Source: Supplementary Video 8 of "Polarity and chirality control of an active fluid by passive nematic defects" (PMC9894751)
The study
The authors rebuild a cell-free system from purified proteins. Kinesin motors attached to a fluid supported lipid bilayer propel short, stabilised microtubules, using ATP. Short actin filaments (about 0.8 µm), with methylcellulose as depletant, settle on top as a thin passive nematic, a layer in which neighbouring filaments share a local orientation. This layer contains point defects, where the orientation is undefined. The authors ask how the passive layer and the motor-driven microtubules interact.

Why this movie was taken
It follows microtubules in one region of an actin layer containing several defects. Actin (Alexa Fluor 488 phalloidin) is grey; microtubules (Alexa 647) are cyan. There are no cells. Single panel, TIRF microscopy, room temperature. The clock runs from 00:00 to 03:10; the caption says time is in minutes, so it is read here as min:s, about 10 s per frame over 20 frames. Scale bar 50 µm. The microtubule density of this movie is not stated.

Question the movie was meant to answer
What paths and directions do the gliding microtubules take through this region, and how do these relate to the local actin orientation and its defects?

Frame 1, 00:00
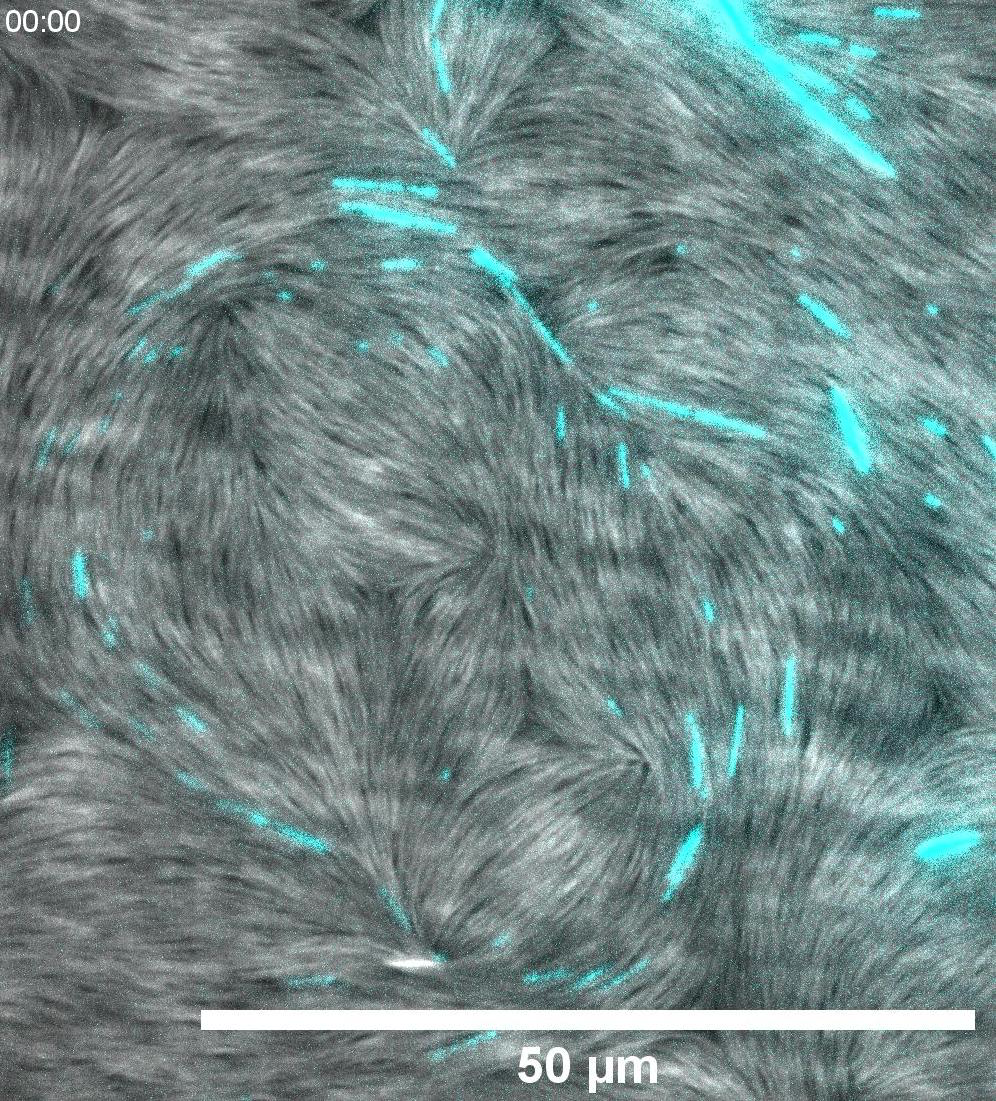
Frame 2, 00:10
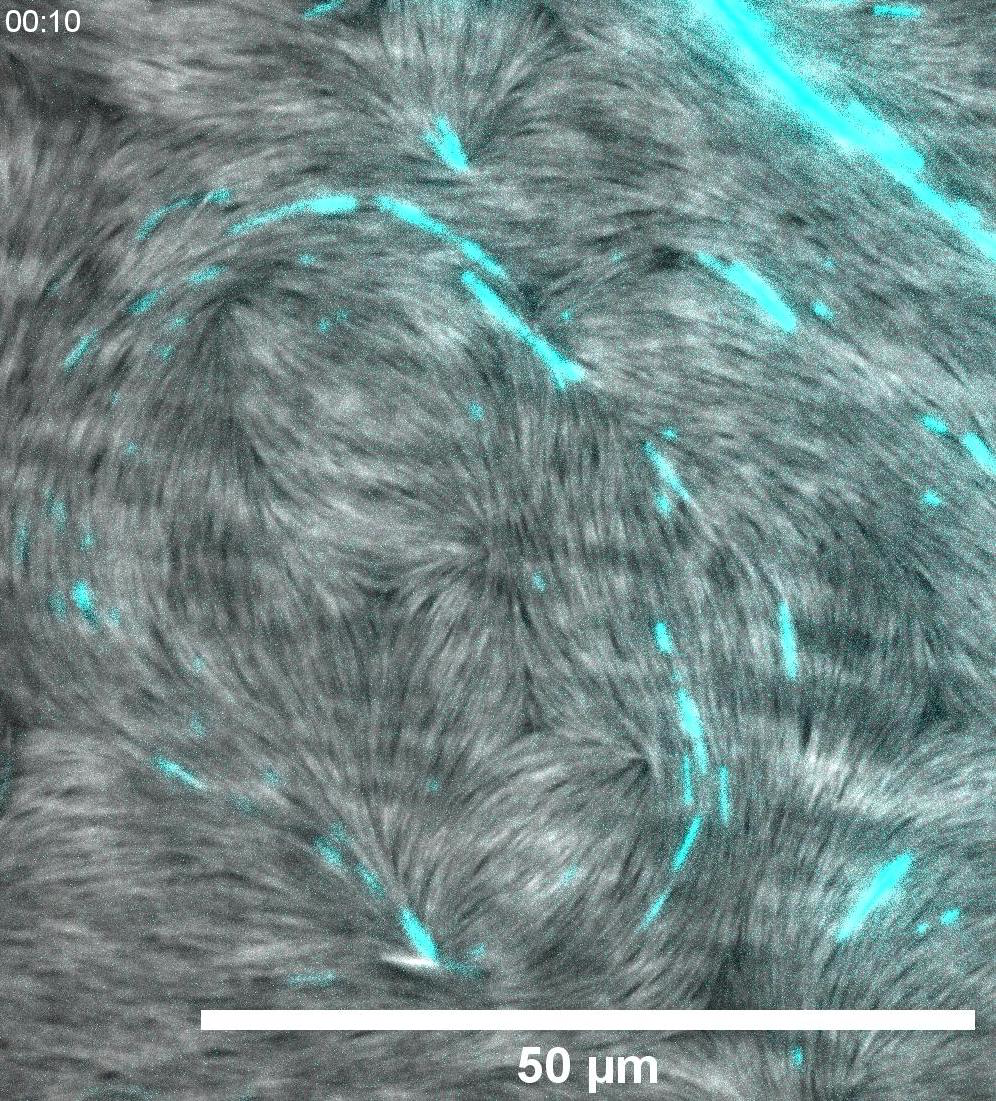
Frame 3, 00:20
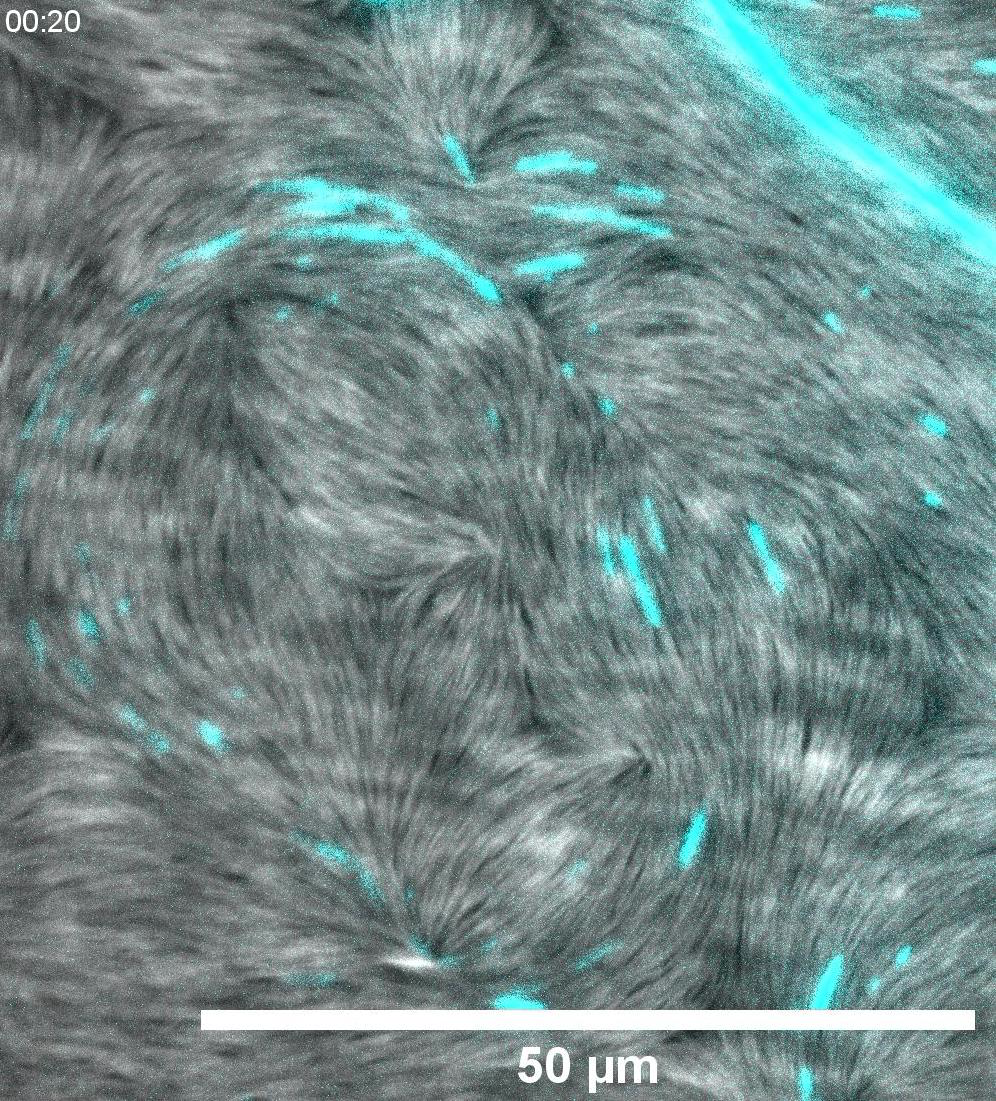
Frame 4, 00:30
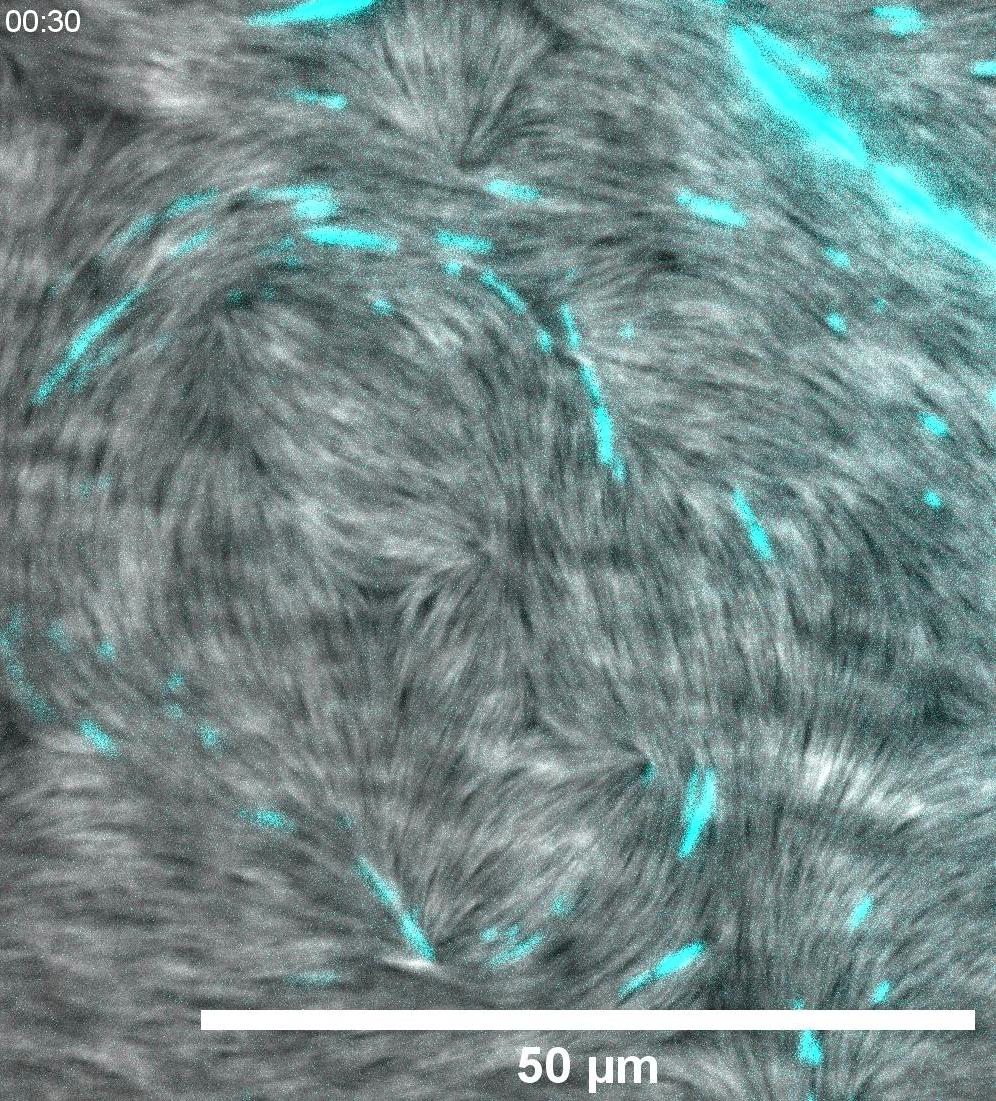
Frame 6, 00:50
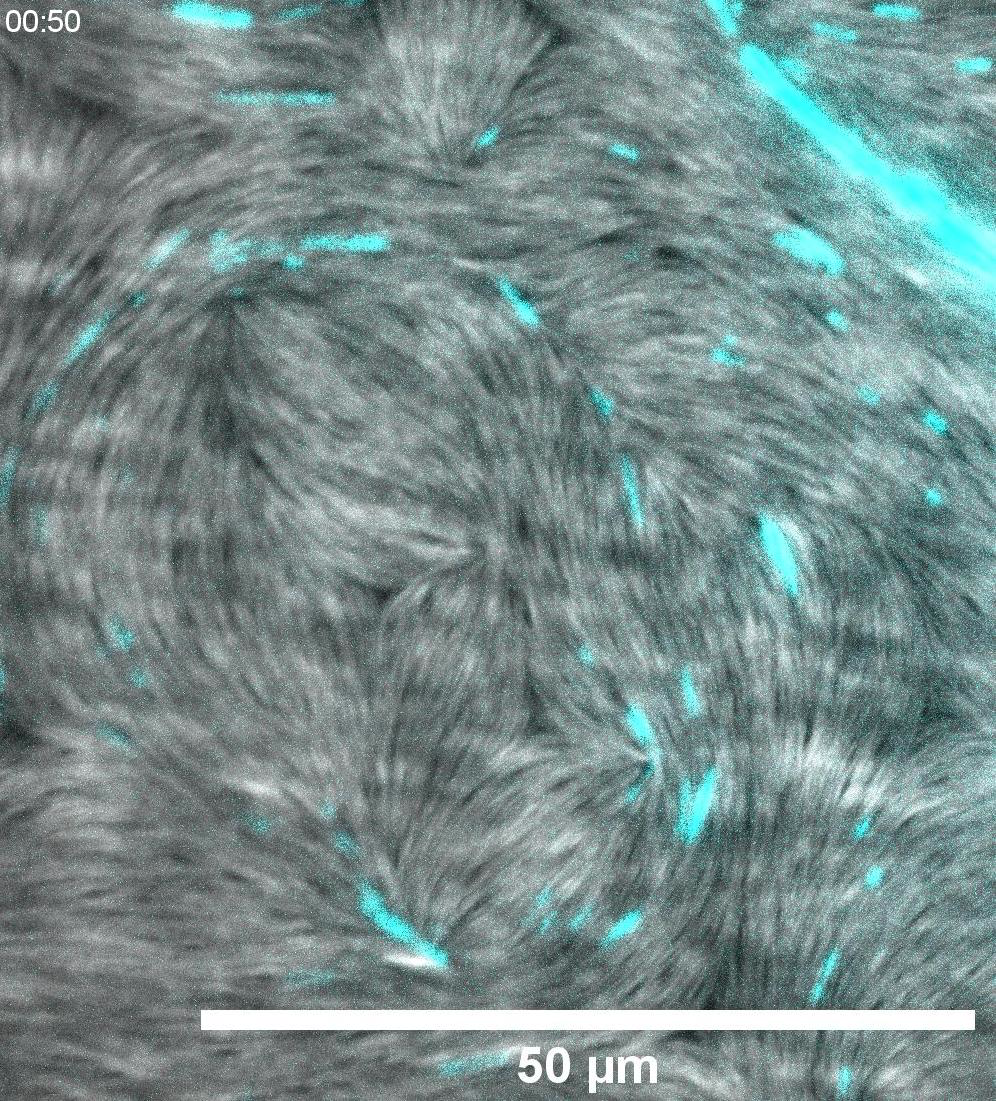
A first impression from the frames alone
Microtubules circulate one way on an actin track that has no polarity. Seen: the loop pattern repeatedly advances up the right flank and over the arch, about 11-12 um per 10 s, and sections farther round fit the same sense. Established: a nematic supplies an axis but no direction, and a director field tangent to a closed loop encloses a net charge of +1. Inference: a set of defects with total charge +1 could create a closed orbit that keeps whichever direction wins, by polarity sorting, recirculation or biased entry. The movie cannot separate these causes, and no single microtubule was followed for a lap.

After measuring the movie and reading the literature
One-way microtubule loop is already published (Fig. 4i)
In this one movie, microtubules circle a closed track in the actin layer in one dominant direction, but the source paper already reports this very loop; checking adds only that the movie clock looks about ten times too fast and that the arrow in the figure seems to point the opposite way to the movie.

What cannot be shown comes first. The movie starts with the loop already running, so what chose its direction is untested here; counter-traffic below about half of the objects would have escaped the test; and no filament is proven to complete a lap, with no lap-time peak found.

What is seen, in one loop in one movie, is a dominant one-way flow. With the loop straightened, each frame matches the next best after an advance of 168 px (10.9 µm) counterclockwise on screen. For the whole loop 19 of 19 frame pairs favour that sense, and 10 of 10 sectors have a forward signal above shuffled order, while 0 of 10 have a backward one. Sector-level pair votes are weaker, 11-18 of 19. Object matching agrees: 154 forward matches against 108 by chance, 111 backward against 110. Drift is negligible.

The topological inference holds. The actin director winds by +1 along the track at three of three scales and lies within a median of 8-10 degrees of it; four +1/2 and two -1/2 defects sit inside, although the noisiest scale gives a different count. Three of three other streams or loops are directional, and the one no-actin control is not.

All this is the published point of the movie. Its legend states it, and Fig. 4i shows this loop with the same six defects. The paper also offers the cause the reader could not separate: asymmetric +1/2 defects eject about 90% of filaments one way, and non-interacting simulated particles form polar rings. So the reader's idea that the loop keeps 'whichever direction wins' is only partly right. Applying that mechanism to this loop is inference; its central region is nearly empty, but microtubules linger at one core.

Two points about the record emerged. First, 10.9 µm per labelled 10 s means 1.1 µm/s, whereas the paper states about 100 nm/s, plots speeds below about 250 nm/s, and two sibling streams give about 0.04-0.1 µm/s. Frames are probably about 100 s apart; an unusually fast sample is the main alternative, since the scale bar agrees with the paper's 0.065 µm pixel. Second, Fig. 4i is a vertical mirror of the movie, so its arrow should run clockwise; it appears counterclockwise, read by eye from a small image. Neither point changes the biology: a one-way loop, already reported and explained.

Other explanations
(1) Mutual polarity sorting by collisions: about 10% as main cause; non-interacting simulations suffice in the paper; untested here. (2) Biased entry from outside streams: about 20% as a contributor; a side branch joins the loop at upper right in projection, its direction not measured. (3) Aliasing or mismatched identities: under 5%; shuffles remove the effect, though the 10.9 µm step exceeds the paper's own 5 µm linking limit. (4) Stage drift: under 1%. (5) Two-way traffic: under 5% for equal traffic; a minority cannot be excluded.

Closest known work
PMC9894751 (source paper, opened): same system, same loop, same defect count, same explanation. Nothing biological is left as new; only the clock and figure-arrow inconsistencies are not stated there in the passages read. Two searches returned otherwise unrelated papers, judged from the listed abstracts and not opened. Circulation of swimming bacteria in patterned liquid crystals is recalled as related but was not retrieved.

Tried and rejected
First correlation script gave no output, rerun as a check. Apparent 4 px jump between frames 15 and 16: registration noise. Lap-time correlation at lags 11-14: no expected peak. Mirrored-traffic injection: backward test insensitive below about half. Smallest-scale defect count is noisy and sums to +0.5. A check peaks lie at the edge of the search window, so they give direction only, not speed. Radial speeds discarded, dominated by the minimum radius or static signal. In a check the no-actin control peaks at zero shift, which is symmetric by construction and says nothing, so only a check is used for the control; later microwell blocks are contaminated by static signal, and the microwell scale is assumed (radius 50 µm).

